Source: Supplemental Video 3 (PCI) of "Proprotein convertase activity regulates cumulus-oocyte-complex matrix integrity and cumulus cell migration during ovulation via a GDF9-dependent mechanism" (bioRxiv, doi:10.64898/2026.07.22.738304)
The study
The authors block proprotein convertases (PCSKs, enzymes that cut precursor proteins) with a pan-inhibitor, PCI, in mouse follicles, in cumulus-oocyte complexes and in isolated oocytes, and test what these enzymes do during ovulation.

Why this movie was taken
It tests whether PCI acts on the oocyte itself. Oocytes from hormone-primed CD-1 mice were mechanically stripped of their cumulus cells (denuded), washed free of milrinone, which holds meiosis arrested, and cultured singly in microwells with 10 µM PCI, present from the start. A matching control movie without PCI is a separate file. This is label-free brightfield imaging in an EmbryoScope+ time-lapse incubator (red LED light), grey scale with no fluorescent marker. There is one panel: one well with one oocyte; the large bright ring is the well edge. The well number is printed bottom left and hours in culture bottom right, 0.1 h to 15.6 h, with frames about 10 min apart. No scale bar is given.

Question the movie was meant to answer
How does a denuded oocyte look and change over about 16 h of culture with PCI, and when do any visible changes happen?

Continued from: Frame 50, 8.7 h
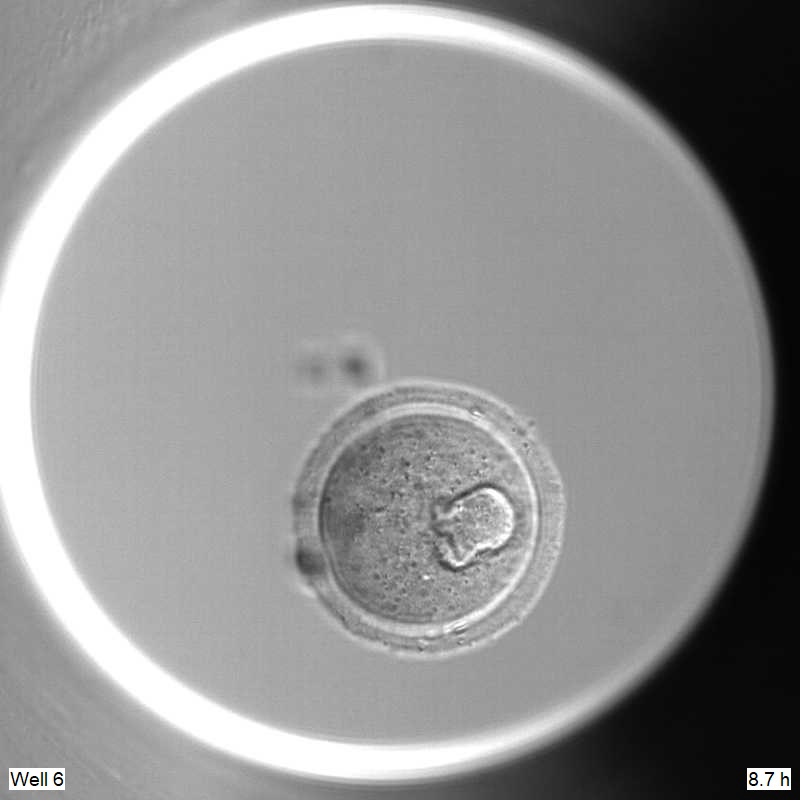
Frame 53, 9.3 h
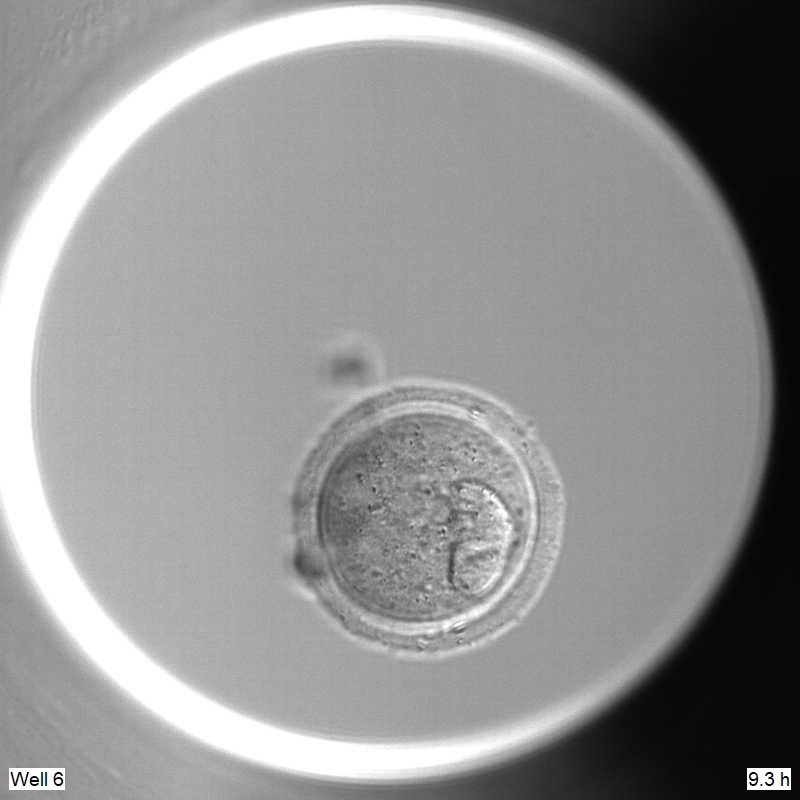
The first polar body is still contracting vigorously, and it now pinches itself nearly in two before partly relaxing. At 8.9 h it is kidney-shaped, with the small inner lobes reduced to one deep notch. By 9.1 h a waist divides it into two rounded lobes, and by 9.3 h these lie together again in a broad, D-shaped body stretched along the flank opposite the cumulus residue, with creases still crossing it.

Leftover actomyosin in the polar body's cortex probably gathered into a transient, ring-like constriction, then lost tension. The renewed broadening argues against completed fragmentation by 9.1 h, though the creases could mark two lobes pressed together or overlapping.

The body has persisted for about 1.5 h since 7.8 h, which further weakens furrow regression, but its inner edge is irregular and abscission remains unseen. The oocyte's outline and zona hold steady, so the instability stays local. No metaphase II spindle can be identified. The untreated oocyte's polar body also keeps changing shape at this age, so the instability is not evidence of a PCI effect.

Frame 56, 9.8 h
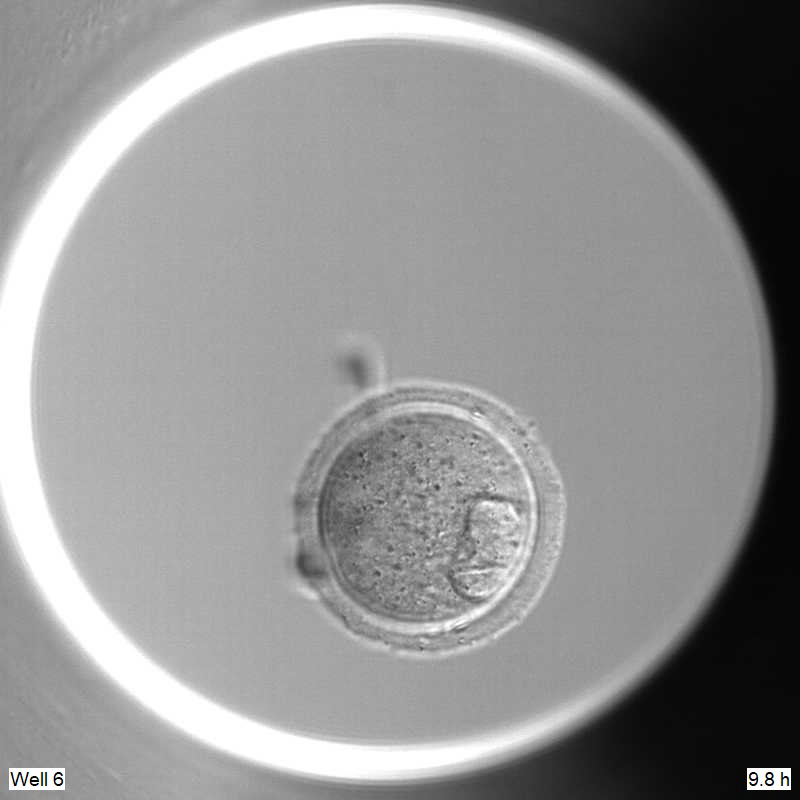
The first polar body goes through another cycle of relaxing and contracting. It draws together by 9.4 h and has a nearly complete oval outline at 9.6 h, although one of the creases seen at 9.3 h still crosses it near one end. By 9.8 h it is elongated along the flank opposite the cumulus residue, its inner side indented, and that crease has sharpened until it marks off a smaller lobe. The single oval outline at 9.6 h argues that the two lobes at 9.3 h were still one body, so the creases then were probably folds rather than completed fragmentation.

The polar body's cortex is probably alternating between low tension, when internal pressure rounds it, and local actomyosin contraction, which folds it. A crease that stays at about the same place for half an hour could be a lasting constriction, a fold of slack membrane or the start of real fragmentation; only its longer persistence would tell. The clear outline at 9.6 h, about 2 h after the first sign of extrusion, makes furrow regression less likely still, though abscission remains unseen.

The oocyte itself keeps a steady outline, evenly scattered granules and an unchanged zona, so PCI still shows no general toxicity.

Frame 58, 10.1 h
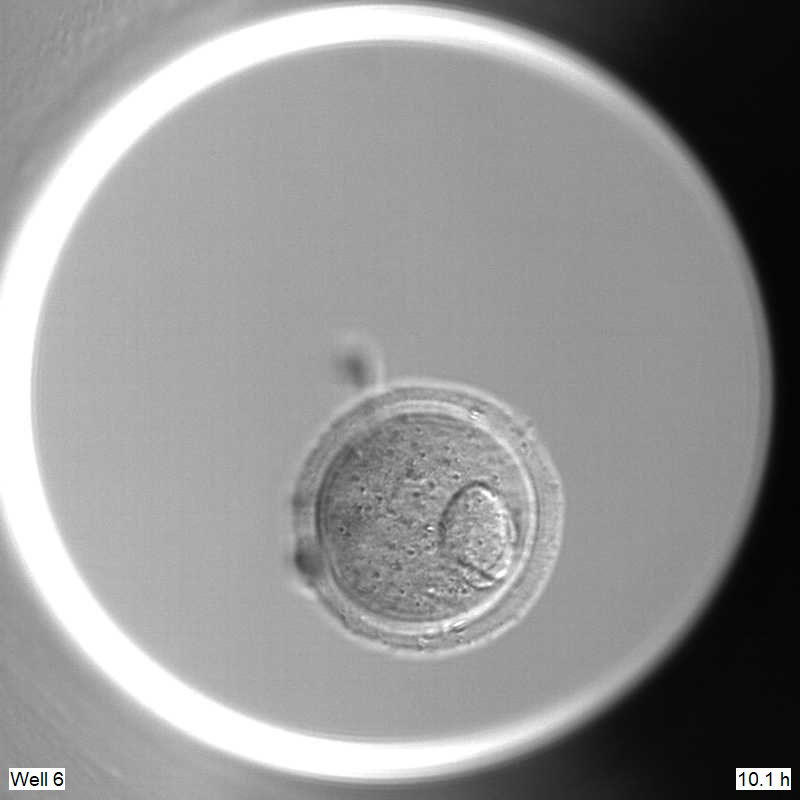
The first polar body rounds up again, and its surface activity shifts to its outer side. The crease that marked off a smaller lobe at 9.8 h has gone by 10.0 h, so it was probably a transient constriction, not fragmentation. The inner side, notched until then, becomes smooth, while a fold runs along the outer side facing the zona. By 10.1 h the body is a broader, egg-shaped dome reaching further over the oocyte's middle, with a small ridge on its outer side and a short crease at the end that was creased before.

Cortical tension is probably being redistributed: where actomyosin relaxes, internal pressure smooths the surface, while contraction or slack membrane folds it elsewhere. The return of a crease at the same end could reflect a persistently contractile or weak patch, but could be coincidence.

The sharp, continuous inner edge again argues against furrow regression, though abscission remains unproven. The oocyte's outline, granules and zona are steady, and no metaphase II spindle can be identified.

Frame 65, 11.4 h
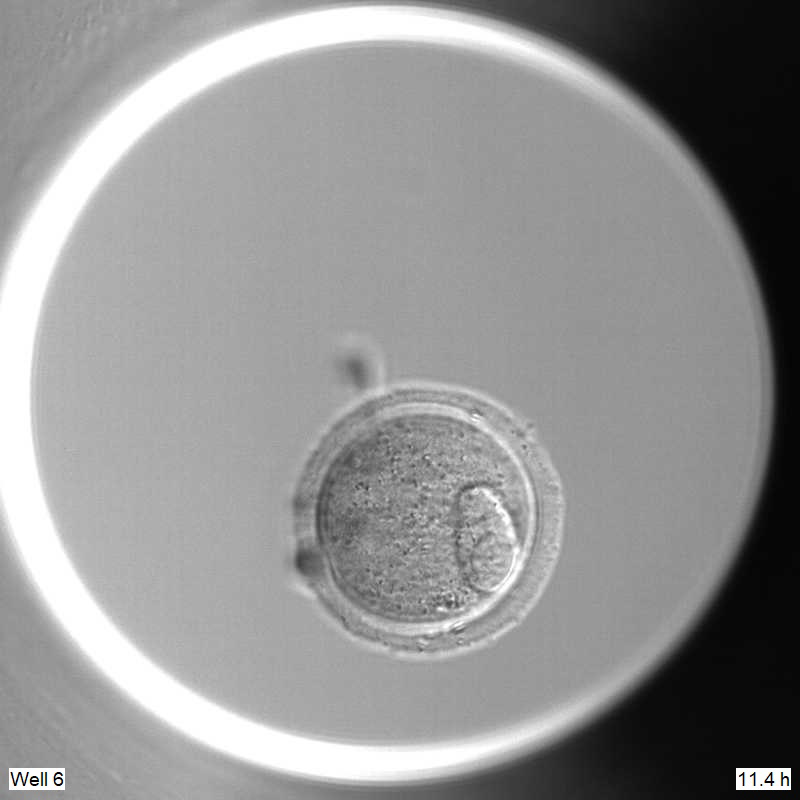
The first polar body is still contracting and relaxing more than 3.5 h after extrusion became visible, and it shows no lasting fragmentation. A small round lobe appears at the previously creased end by 10.3 h. By 10.5 h the inner side is drawn into a point, which becomes a notched lobe at 10.7 h. Creases cross an angular body at 11.0 h, then mostly smooth out by 11.2 h. At 11.4 h the body is narrower and lies along the flank opposite the residue, with a rounded lobe again outlined at the same end. That recurrence favours a persistently weak or contractile patch of cortex over coincidence, although overlapping folds could look similar. The beaded, fainter inner edge at 11.4 h could be fine ruffling or slight defocus; the body's persistence argues against furrow regression.

The oocyte's outline stays steady, but from about 10.3 h coarse dark granules gather at its margin beside that same end of the polar body, and by 11.4 h they form a distinct cluster. They could be organelles collecting under the cortex there or small remnants in the perivitelline space; brightfield cannot tell.

No further division occurs. This is compatible with progress toward metaphase II arrest, which Emi2 normally maintains by restraining the APC/C, but no spindle is visible.

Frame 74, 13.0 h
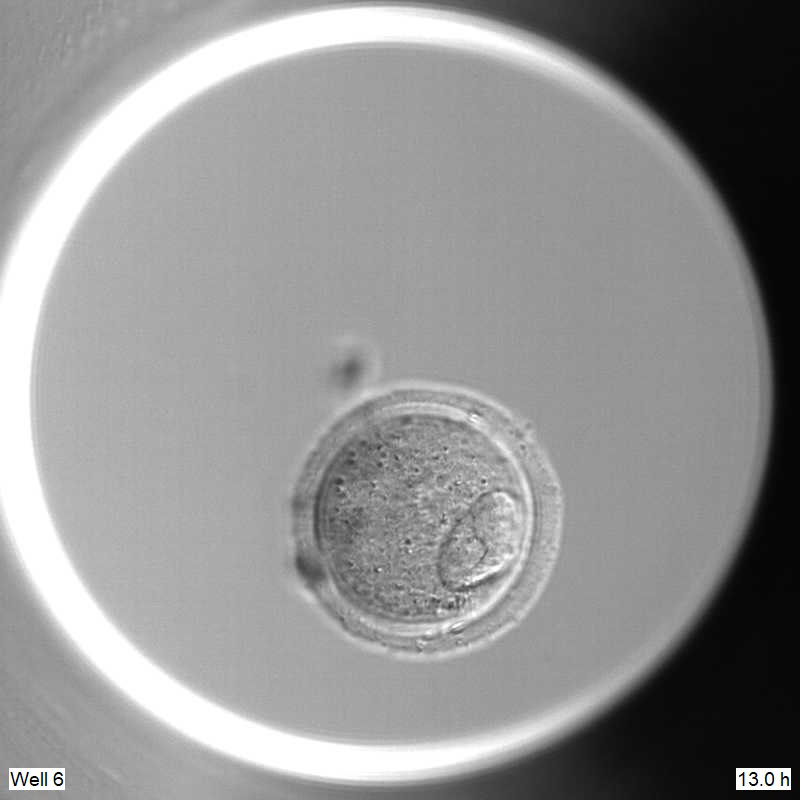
The first polar body is calming: its cortex still folds, but its shape now changes only about half as much between frames as it did at 8 to 9 h. The lobe outlined at 11.4 h is gone by 11.7 h, so it was another transient fold. A small fold then appears at the opposite end (11.7 to 11.9 h), which weakens my idea of one persistently weak patch. The inner side is slightly indented at 12.1 to 12.3 h, then the outline becomes a nearly smooth oval by 12.4 to 12.8 h. A faint curved crease crosses the body from 12.3 h and has become angular by 13.0 h, though the outer contour stays whole.

Residual actomyosin activity is probably declining, letting internal pressure round the body; the late crease shows that it has not ceased, or that slack membrane still folds. More than 5 h of persistence makes furrow regression unlikely.

The oocyte's granules do not become fewer on the side away from the polar body, and the coarse cluster beside the polar body's end persists, so there is no sign of general organelle clumping. The outline and zona remain intact and no second division occurs, compatible with metaphase II arrest, though no spindle is visible.

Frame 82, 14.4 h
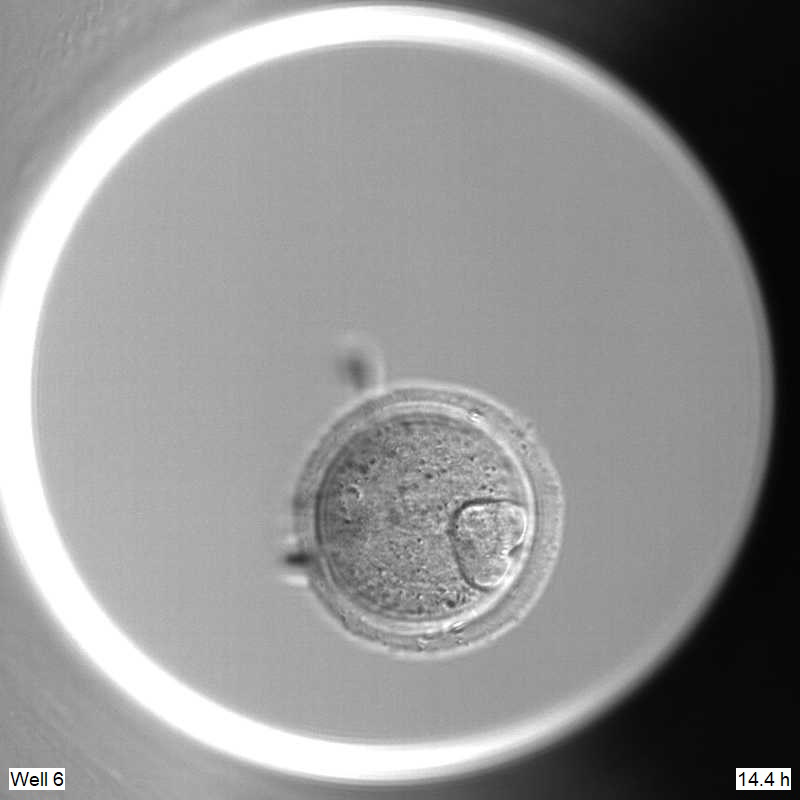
The first polar body keeps reshaping, though less from frame to frame than in its first hours, so its calming is partial. The crease across it disappears by 13.5 h, leaving an angular body with a flattened outer side. By 13.9 h its inner side is drawn into a blunt, irregular point; by 14.2 h that side has relaxed into a smooth dome while a notch opens on the outer side. At 14.4 h the notch persists in a compact, heart-shaped body.

This switch between sides resembles earlier cycles and suggests that actomyosin tension still shifts around the cortex more than 6 h after extrusion began. The changes now build up over several frames rather than within one. The notch could precede fragmentation, but the body remains one piece. Slack membrane folding or turning of the body could also contribute.

The oocyte's scattered granules are unchanged, and the coarse cluster at its margin beside the polar body's end is still there, so it is a lasting feature rather than a passing focus effect. The outline and zona stay intact and no second division occurs, still compatible with metaphase II arrest, although no spindle is visible.

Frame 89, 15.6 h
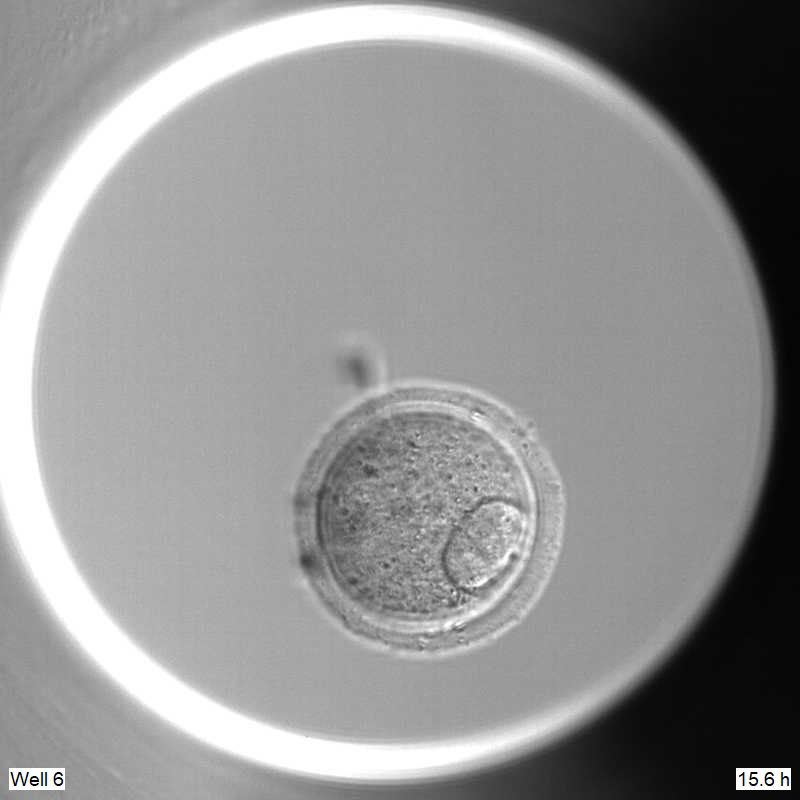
The first polar body ends the movie as a single, rounded body, so the notch at 14.4 h was another transient fold, not the start of fragmentation. The notch is gone by 14.6 h, leaving a narrower, creased body. By 14.9 h its inner side is rounded, with its outer side still angular, and by 15.6 h it is a nearly smooth oval lying along the oocyte's flank. Residual actomyosin tension has probably fallen again, letting internal pressure round the body, but earlier smooth phases did not last, so this need not be its final calming.

The oocyte keeps its outline, granular cytoplasm and zona, with the coarse granule cluster still beside the polar body's end. It neither divides again nor re-forms a visible nucleus, compatible with metaphase II arrest, though the spindle remains unseen. In this oocyte, 10 µM PCI therefore allowed GVBD at 0.8–0.9 h and polar body extrusion from about 7.5 h, without obvious damage. The untreated oocyte of the matching movie passes the same landmarks at 0.8–1.0 h and by 7.8 h, so this pair shows no delay. Subtler defects, developmental competence and differences in rate across many oocytes cannot be judged from two cells.

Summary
A fully grown mouse oocyte waits in prophase I while high cAMP restrains CDK1–cyclin B. Removing milrinone normally lets cAMP fall, and this oocyte resumed meiosis in PCI: its nucleolus, still sharp at 0.8 h, was gone at 0.9 h, marking germinal vesicle breakdown. For the next six hours it looked almost static, with a slightly flattened outline, while it probably built and positioned a spindle. Its centre was smoother than its surroundings from about 1.5 to 3.8 h, and a streaked, granule-poor patch lay off-centre at about 5.9–6.4 h; both are tentative evidence for a spindle region.

At 7.5–7.7 h a two-lobed structure with a narrow waist appeared over that place, and by 7.8 h it had given way to a single body overlying the cell, most likely the first polar body leaving after APC/C-triggered anaphase I. Probably through residual actomyosin contraction, this body repeatedly creased, pinched and rounded, changing about half as much between frames after 12 h as at 8–9 h, and it came to lie along the flank opposite the cumulus residue. It persisted to 15.6 h, while the oocyte stayed intact and undivided, compatible with metaphase II arrest, although the spindle and chromosomes were never identified.

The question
This movie answers the descriptive question clearly. With PCI, the oocyte starts with an intact germinal vesicle (0.1 h), loses it between 0.8 and 0.9 h, shows little change through 7.3 h, and begins extruding a polar body at about 7.5 h. That body is distinct by 7.8 h and still present at 15.6 h. The zona and oocyte surface show no obvious damage. The untreated oocyte of the matching movie loses its nucleolus between 0.8 and 1.0 h and first bulges between 7.6 and 7.8 h, so PCI neither blocked nor visibly delayed nuclear maturation in this pair. Two oocytes cannot reveal small differences in timing or success rate, and brightfield cannot establish chromosome segregation, metaphase II, fertilizability, or whether PCI inhibited its targets.

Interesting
1. The polar body reshapes repeatedly from 8.0 to about 15 h. The movement is clear, and the untreated polar body does it too, so it is probably normal for this culture; residual actomyosin as its cause is a guess. Image F-actin and myosin-II, and inhibit ROCK or myosin after extrusion.

2. Extrusion first shows as two lobes, together about half the oocyte's diameter across, which become one body nearly two-fifths as wide as the oocyte. The untreated oocyte, seen in profile, makes a two-lobed bulge and then a body of the same widths, only about a fifth of the oocyte's diameter high. The large look of the treated polar body is therefore best explained by a flattened body seen face-on, not by a less unequal division. Whether the waist is the cleavage furrow is unknown. Image membrane and spindle in 3D at one-minute intervals.

3. The oocyte's outline flattens slightly from about 1.8 h and looks rounder near 7.5 h. The untreated oocyte also flattens from about 1.9 h and is rounder by 6.2 h, which makes a normal softening and stiffening of the meiotic cortex more likely than a PCI effect. My confidence is moderate, because tilt and focus contribute. Measure cortical tension by micropipette aspiration alongside live myosin-II imaging, in both treatments.

4. Coarse granules gather beside one end of the polar body from about 10.3 h and stay to the end. They could be organelles under the cortex or remnants outside it. Label mitochondria, lipid droplets and membrane to tell.

